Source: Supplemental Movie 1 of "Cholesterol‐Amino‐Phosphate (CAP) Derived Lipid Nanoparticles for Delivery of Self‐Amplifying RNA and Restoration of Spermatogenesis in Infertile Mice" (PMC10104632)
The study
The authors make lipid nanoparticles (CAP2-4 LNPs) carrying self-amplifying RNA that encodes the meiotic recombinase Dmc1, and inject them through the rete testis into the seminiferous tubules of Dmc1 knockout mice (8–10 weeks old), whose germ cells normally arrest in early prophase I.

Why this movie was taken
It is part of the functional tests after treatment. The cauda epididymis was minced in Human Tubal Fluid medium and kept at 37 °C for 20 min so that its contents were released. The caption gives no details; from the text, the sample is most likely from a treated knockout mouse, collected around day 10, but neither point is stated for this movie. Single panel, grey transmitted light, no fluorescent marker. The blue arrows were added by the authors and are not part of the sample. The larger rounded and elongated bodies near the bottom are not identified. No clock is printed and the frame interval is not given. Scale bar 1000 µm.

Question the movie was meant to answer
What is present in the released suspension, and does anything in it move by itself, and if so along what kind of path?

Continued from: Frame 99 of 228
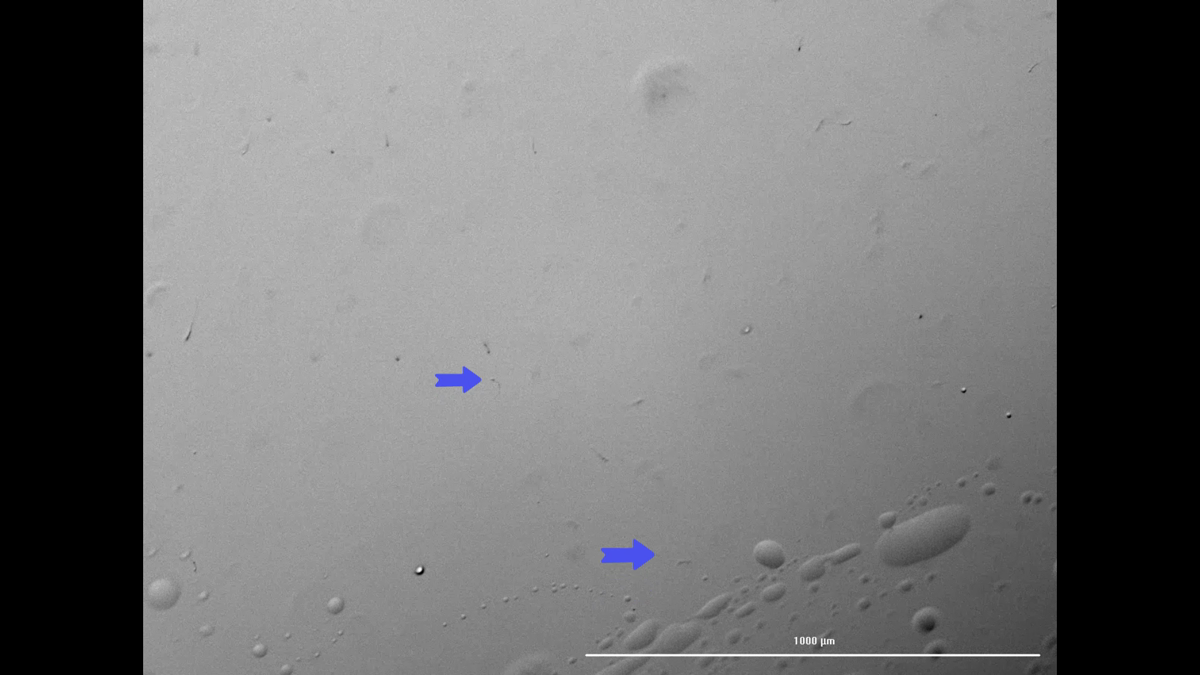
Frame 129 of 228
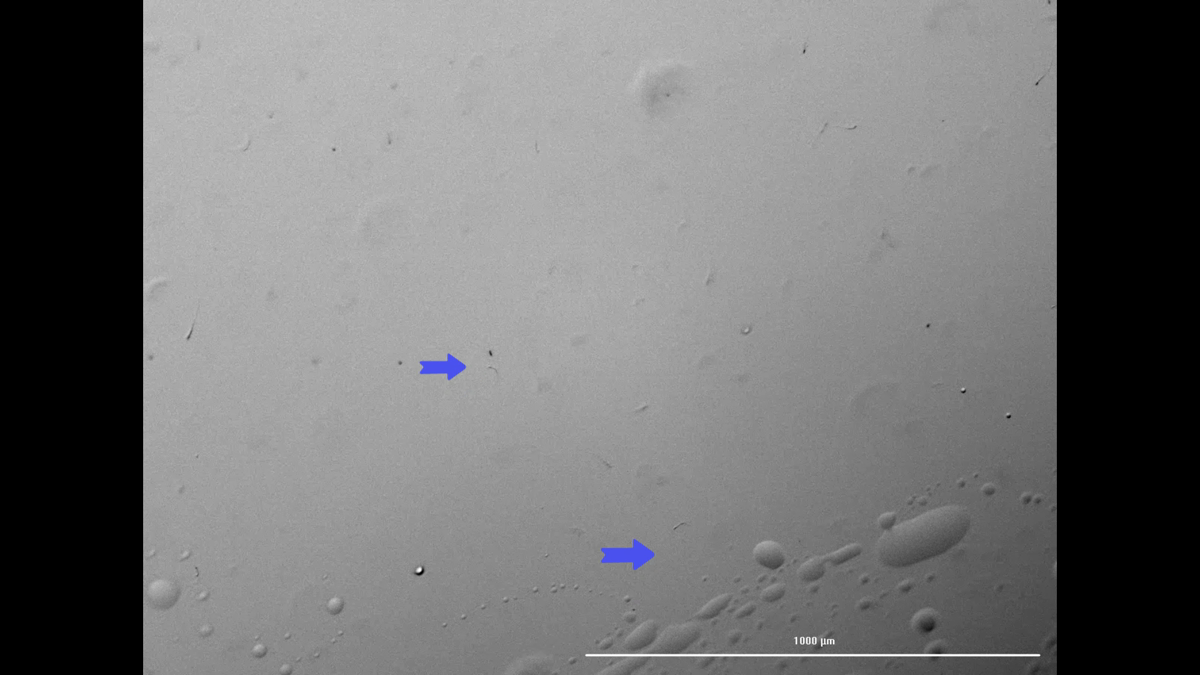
The second sperm-like cell now swims well clear of the droplets, and faster than the first. It moves about 80 µm away from them, while nearby free bodies drift about 10–15 µm, with no motion in its direction. The droplets stay fixed, so flow or stage movement cannot easily explain this. Its course is nearly straight but uneven: it advances about 30 µm in each of three fresh views and hardly at all in the one at frame 119, when it looks short and dense and is probably turning or rolling. Its profile goes from crosswise to steep and then oblique, and about 40–45 µm is now visible. Its tail is still not fully resolved, but its travel makes a passive fragment unlikely.

The first arrowed cell also keeps progressing, gaining about 40 µm on the drift and roughly halving its distance to the cell above. Its tail straightens and then hooks again, and its course continues to veer slightly toward its head's side.

Such movement needs working axonemes and ATP, but not every cell shows it: the left-edge cell hardly moves, and the cell above the first arrow changes posture while drifting. The unarrowed mover at upper right reaches a dense, drifting cell and overlaps it, after which its path can no longer be followed with confidence.

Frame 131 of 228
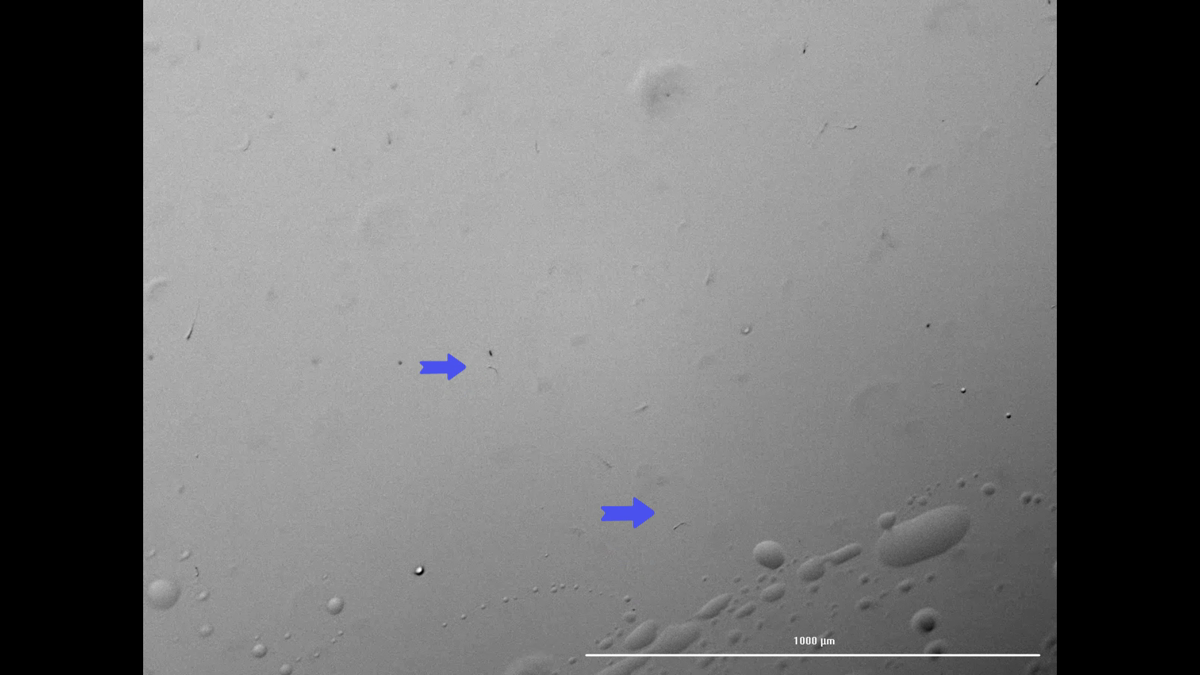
Neither swimming cell moves or changes posture here. The first arrowed sperm keeps its hooked tail about 30 µm below the dense-ended cell above it, and the second keeps its oblique bend. Free particles also stay exactly in place, so this is most likely one repeated image rather than both flagella stopping together. Only the second arrow has shifted, catching up with the cell's earlier advance, and its jump is not a measure of swimming.

Taken with the previous intervals, both tracked cells have been heading away from the droplets, against the weak drift. In other work, mouse sperm can turn to swim upstream (rheotaxis), a turn that depends on the rolling of the beating tail rather than on the head (PMC5362262). That could be contributing here, but two cells in slow, changing flow cannot separate it from chance or from the authors choosing cells that stand out against the drift.

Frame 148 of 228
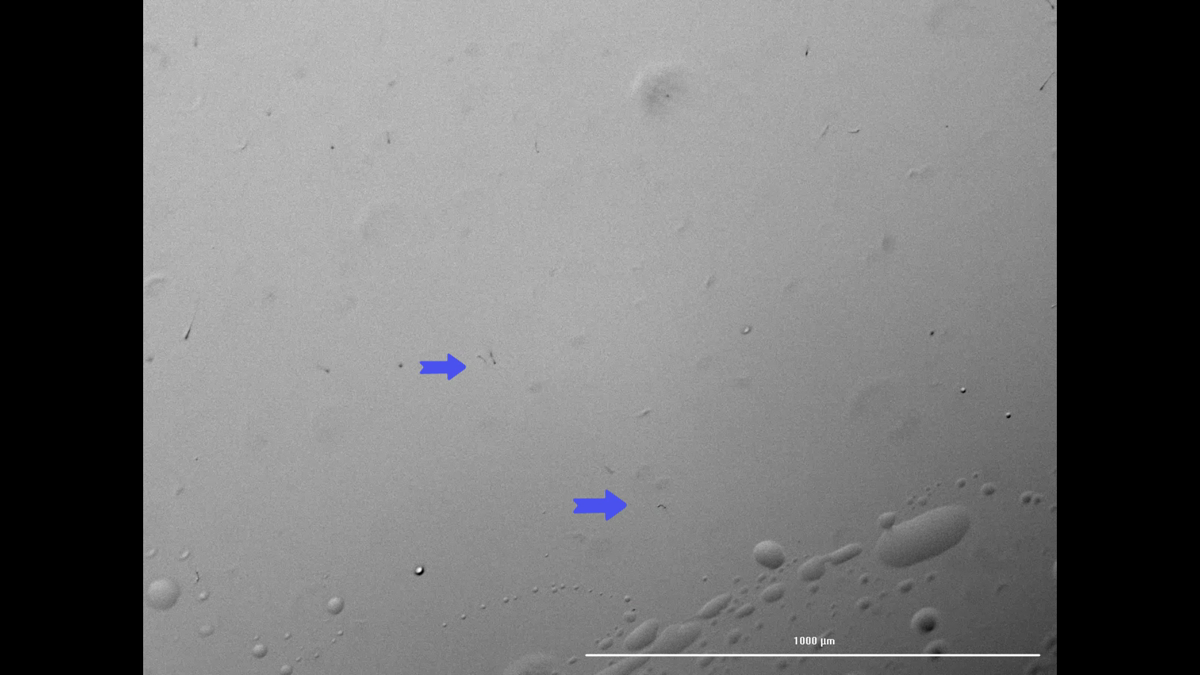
Both arrowed sperm keep swimming, so progressive motility now persists over several more fresh views. The second cell gains about 70 µm on the drift: it travels about 55–60 µm farther from the fixed droplets, while nearby free bodies move about 15 µm toward them. Its body straightens upright, then shortens into a hooked, crosswise profile, as flagellar bending plus rolling would produce. Its steps shrink from one view to the next and swing to one side, so its course, nearly straight until now, begins to bend.

The first cell covers about 35–40 µm and draws level with the cell that had been above it, which only drifts while opening into a longer profile with its denser end down. At their closest they almost overlap, then a gap opens, so they show no lasting attachment, although they may lie at different depths.

Both swimmers still head roughly against the drift. That remains compatible with rheotaxis, but two chosen cells cannot establish it. The left-edge tailed cell again only drifts.

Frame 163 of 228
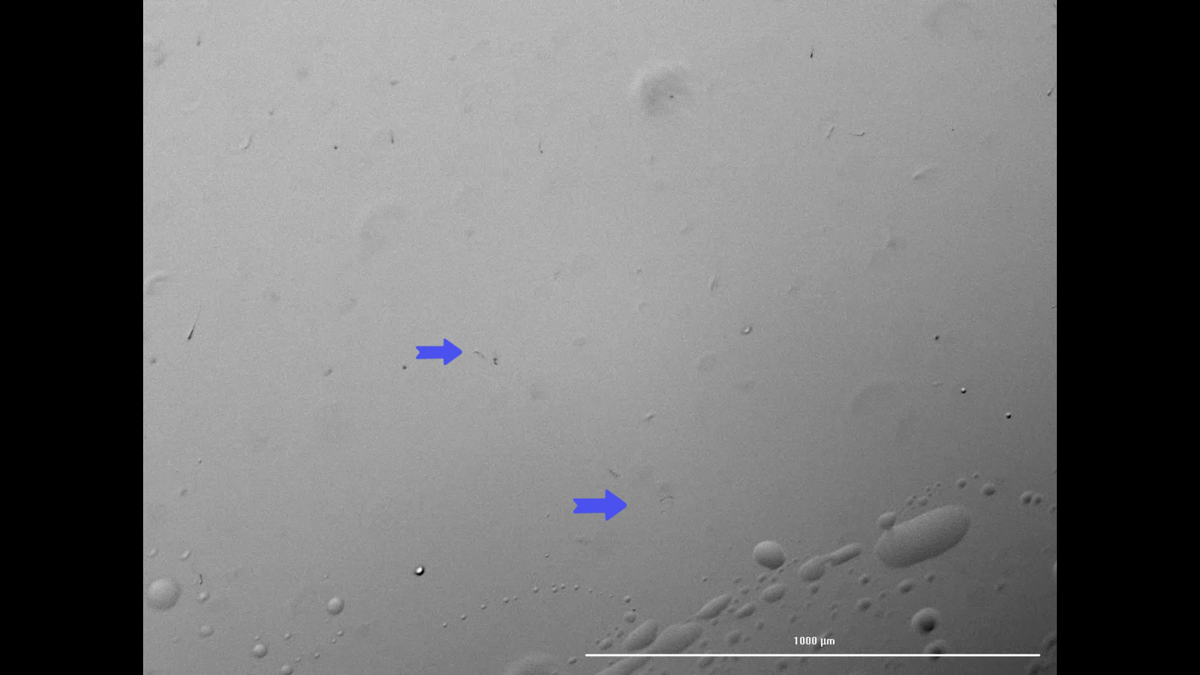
Both arrowed sperm are still swimming against the drift, but the second has slowed to about the pace of the first. Free bodies move about 9–15 µm toward the fixed droplets. The second cell gains only about 20–25 µm on them over two fresh views, a smaller step per view than in recent intervals. Its hooked profile becomes oblique, then a faint arch, so flagellar bending may now be turning it more than propelling it, though swimming up or down in depth would also shorten its apparent path.

The first cell gains a similar distance and stays curved. It pulls away from the cell it had just passed, widening the gap from about 20 to 35 µm, which further argues against attachment. That neighbour shortens to a compact profile but only drifts, as a rolling or tilting cell would.

A filament at upper left changes its curve, while the left-edge sperm keeps its straight tail. Motility thus remains uneven between cells and over time.

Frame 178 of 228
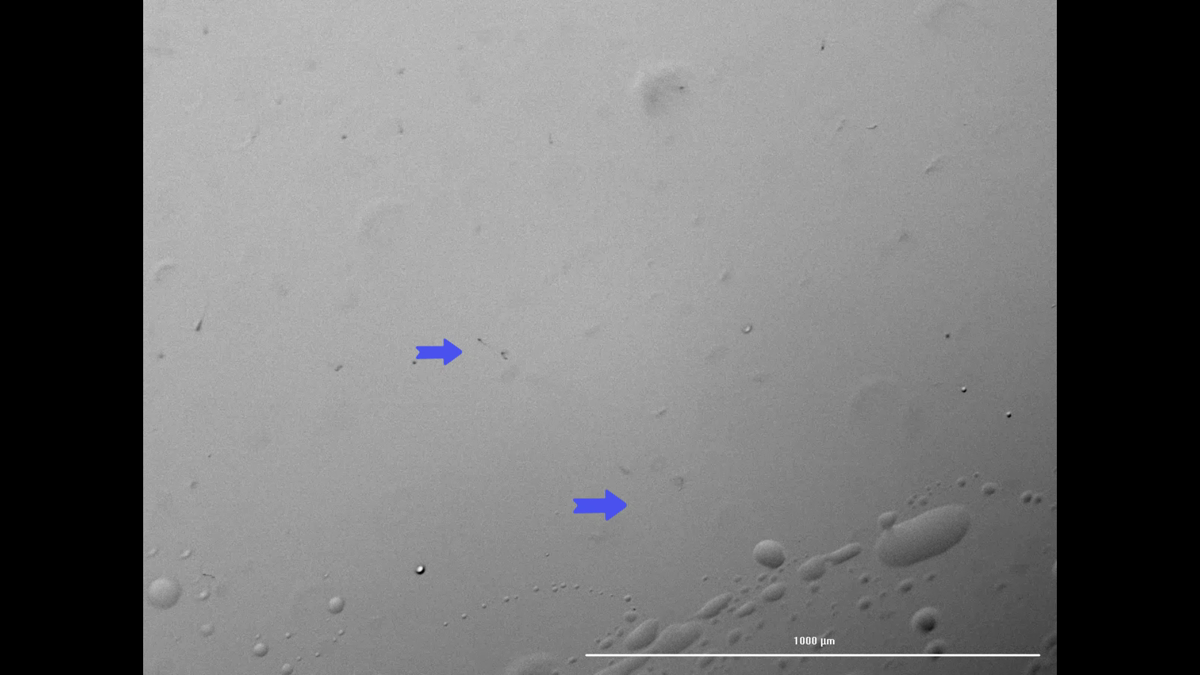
Both arrowed sperm keep swimming even though the current carrying them has changed direction. Free bodies now move about 20–25 µm, mostly sideways past the fixed droplets rather than toward them. Relative to neighbours, the first cell gains about 25 µm, in two similar steps, its dense head leading and its tail straightening behind it. The cell it had overtaken simply drifts, so their gap grows from about 35 to 60 µm. Such even progress in a changing current is what steady flagellar thrust would give.

The second cell gains about 30 µm, more in the first of two fresh views than in the second. In the first it crosses a blurred, out-of-focus body that is drifting with the fluid, so part of its dense, irregular look there is overlap; it then appears as a compact body beyond, perhaps with its tail curled or turned into depth. The exact size of each step is therefore uncertain.

The second cell's course is bending round, and it now moves across the flow rather than against it, which weakens rheotaxis as an explanation. The left-edge sperm again only drifts.

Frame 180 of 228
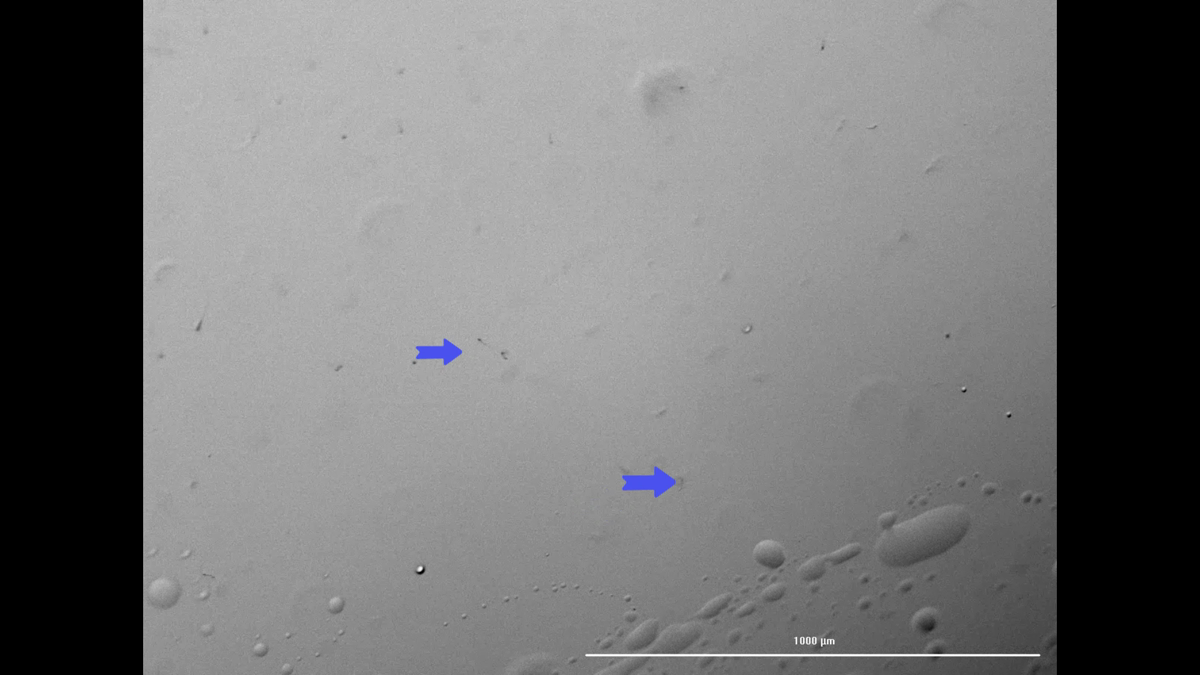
Neither swimming sperm visibly moves or bends here. The first keeps its head-first posture with its tail straight behind it, about 55 µm from the drifting neighbour, and the second keeps its compact profile. Free particles also hold their places, so this is most likely one repeated image rather than both flagella pausing.

Only the second arrow has moved, now reaching the compact body. The authors therefore seem to follow the same cell through its change from arch to compact form, which supports the earlier tracking but adds no swimming distance.

That cell's uneven steps and changing shape might tempt one to call it hyperactivated. In other work, calcium entry through CatSper channels drives deep, asymmetric tail bends and erratic paths in capacitating mouse sperm, usually after longer incubation than 20 minutes. With its tail unresolved and views this sparse, ordinary beating combined with rolling or turning into depth remains just as plausible.

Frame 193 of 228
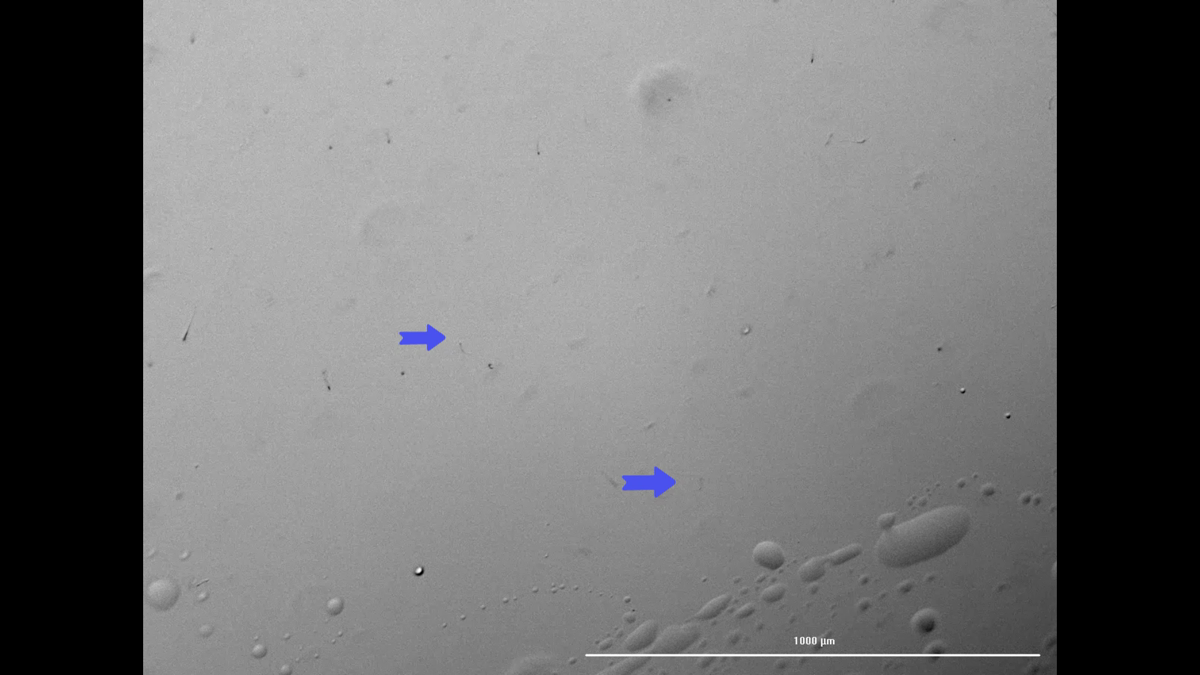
The second arrowed sperm curves round and swims on almost regardless of the current, so the flow is not carrying it. Free bodies first drift about 35–40 µm, yet this cell, if the faint upright body just beyond its arrow is still the same one, moves about 15–20 µm nearly the opposite way. When the drift then falls to about 2–5 µm, it covers a further 30 µm. Its path relative to the droplets stays a smooth arc through both views, while the blurred body it had crossed is swept off with the fluid. A likely reason is that it swims close to the glass, where fluid moves slowly. It no longer heads away from the droplets but begins to approach the nearest large one.

The first cell, by contrast, rides the current and swims on top of it. It reorients and gains only a few micrometres in the strong drift, then about 10–15 µm in the quiet view, led by its dense end with a curved tail behind, and the gap to its drifting neighbour widens again. The two swimmers now head in diverging directions, and a turn made with so little response to flow argues against flow-guided swimming.

A cell at lower left changes from compact to elongated with a dense lower end, by bending or rolling. The left-edge sperm keeps its straight tail and only drifts.

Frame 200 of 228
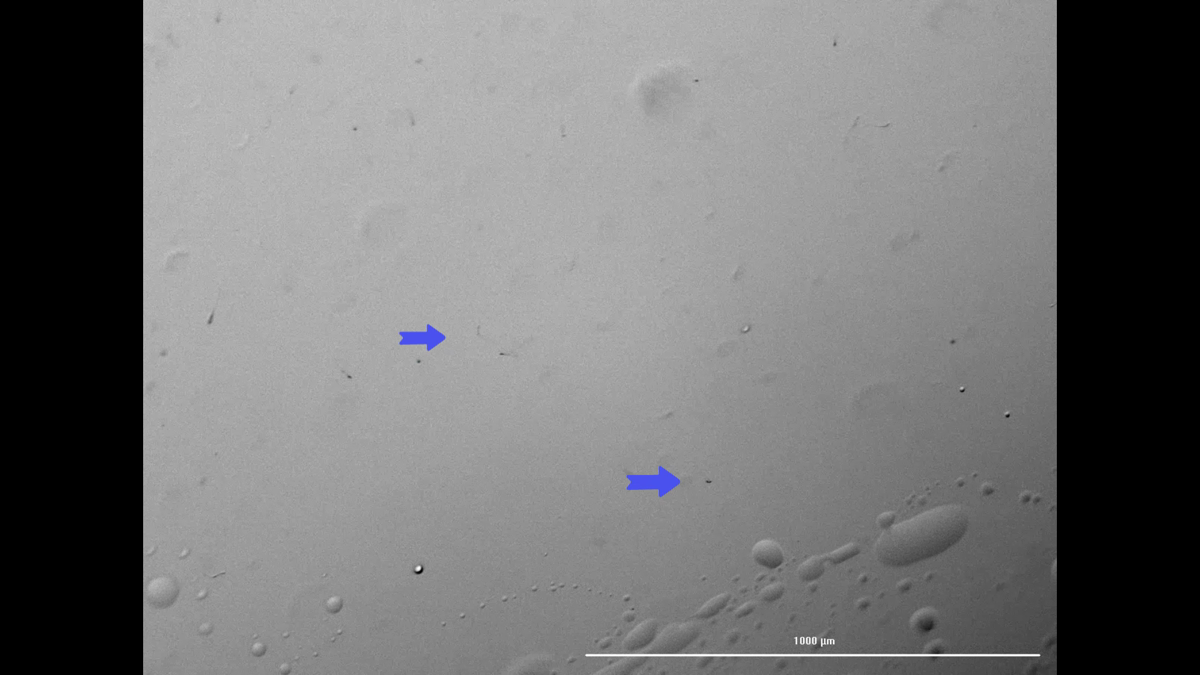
The current returns and makes the two arrowed sperm easier to tell apart: it carries the first, while the second hardly feels it. Free bodies move about 40 µm around the first cell and 40–75 µm nearer the second. The first cell covers about 50 µm in much the same direction, of which only about 10 µm can be credited to swimming, and its tail takes a different bend.

The second cell moves only about 15–20 µm, continuing its arc toward the droplets. It falls more than 50 µm behind the free material around it, but its advance is about the same size as in calmer views, so it is more likely sheltered in slow fluid near the glass than straining against the flow. It changes from a faint upright body to a short, dense, crosswise one, probably by rolling or turning into focus, if it is the same cell.

The first cell's neighbour opens from a curl into a dense head with a trailing tail. The left-edge sperm, long and straight before, now shows a shorter dense front part with a fainter tail. Both move with the flow, so passive rolling remains as likely as beating.

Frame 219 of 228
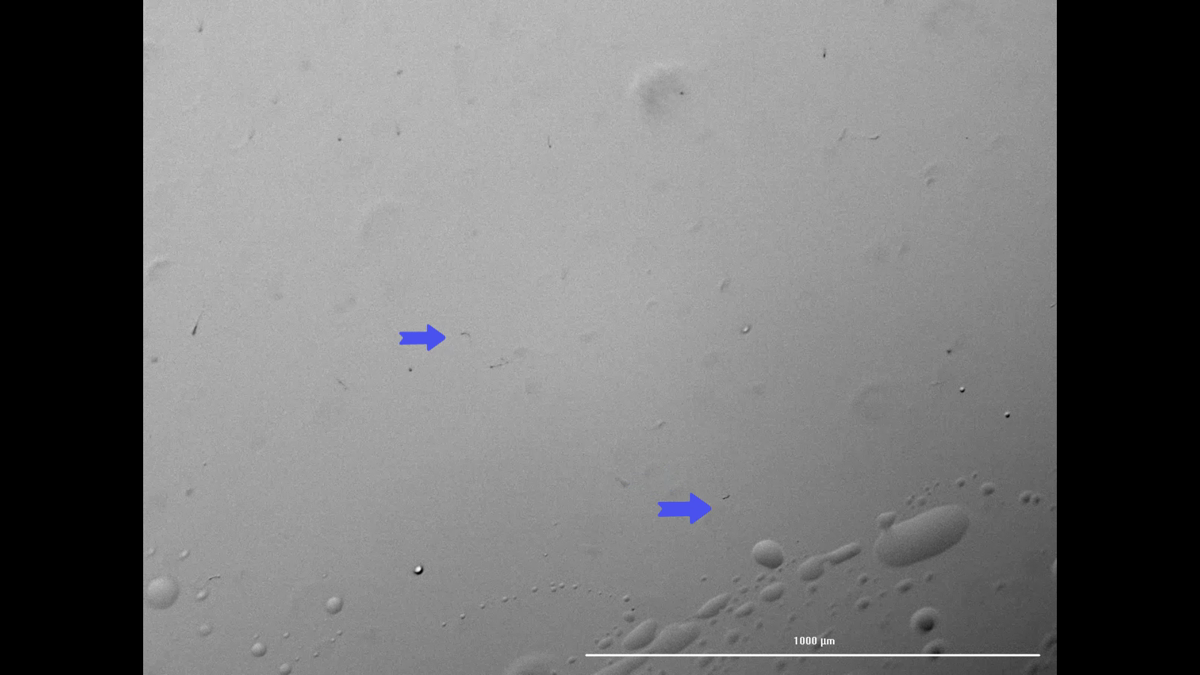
The second sperm-like cell is swimming actively toward the droplets, and this interval removes much of the earlier doubt. Nearby free bodies drift about 30 µm, but it travels about 50 µm with its sideways motion opposite to theirs. Slower fluid near the glass could make a cell lag, but could not send it the other way. It advances about 30 µm relative to the droplets in the first fresh view and 20 µm in the second, when flow almost stops. Having first left the droplets and later turned back, it follows a smooth turning path, probably steered by asymmetric flagellar bending. Its profile lengthens and curves, though most of its tail remains unresolved.

The first arrowed sperm is swept along by the flow, yet it gains about 20 µm on nearby material over the two views. That is its usual pace of roughly 10 µm per fresh view, so it is still swimming. It shows a dense head with a trailing tail, then a hook, which suggests continued beating.

The left-edge sperm recovers its long, straight tail while drifting, so its earlier shortening was probably passive tilt. The last frames repeat one image.

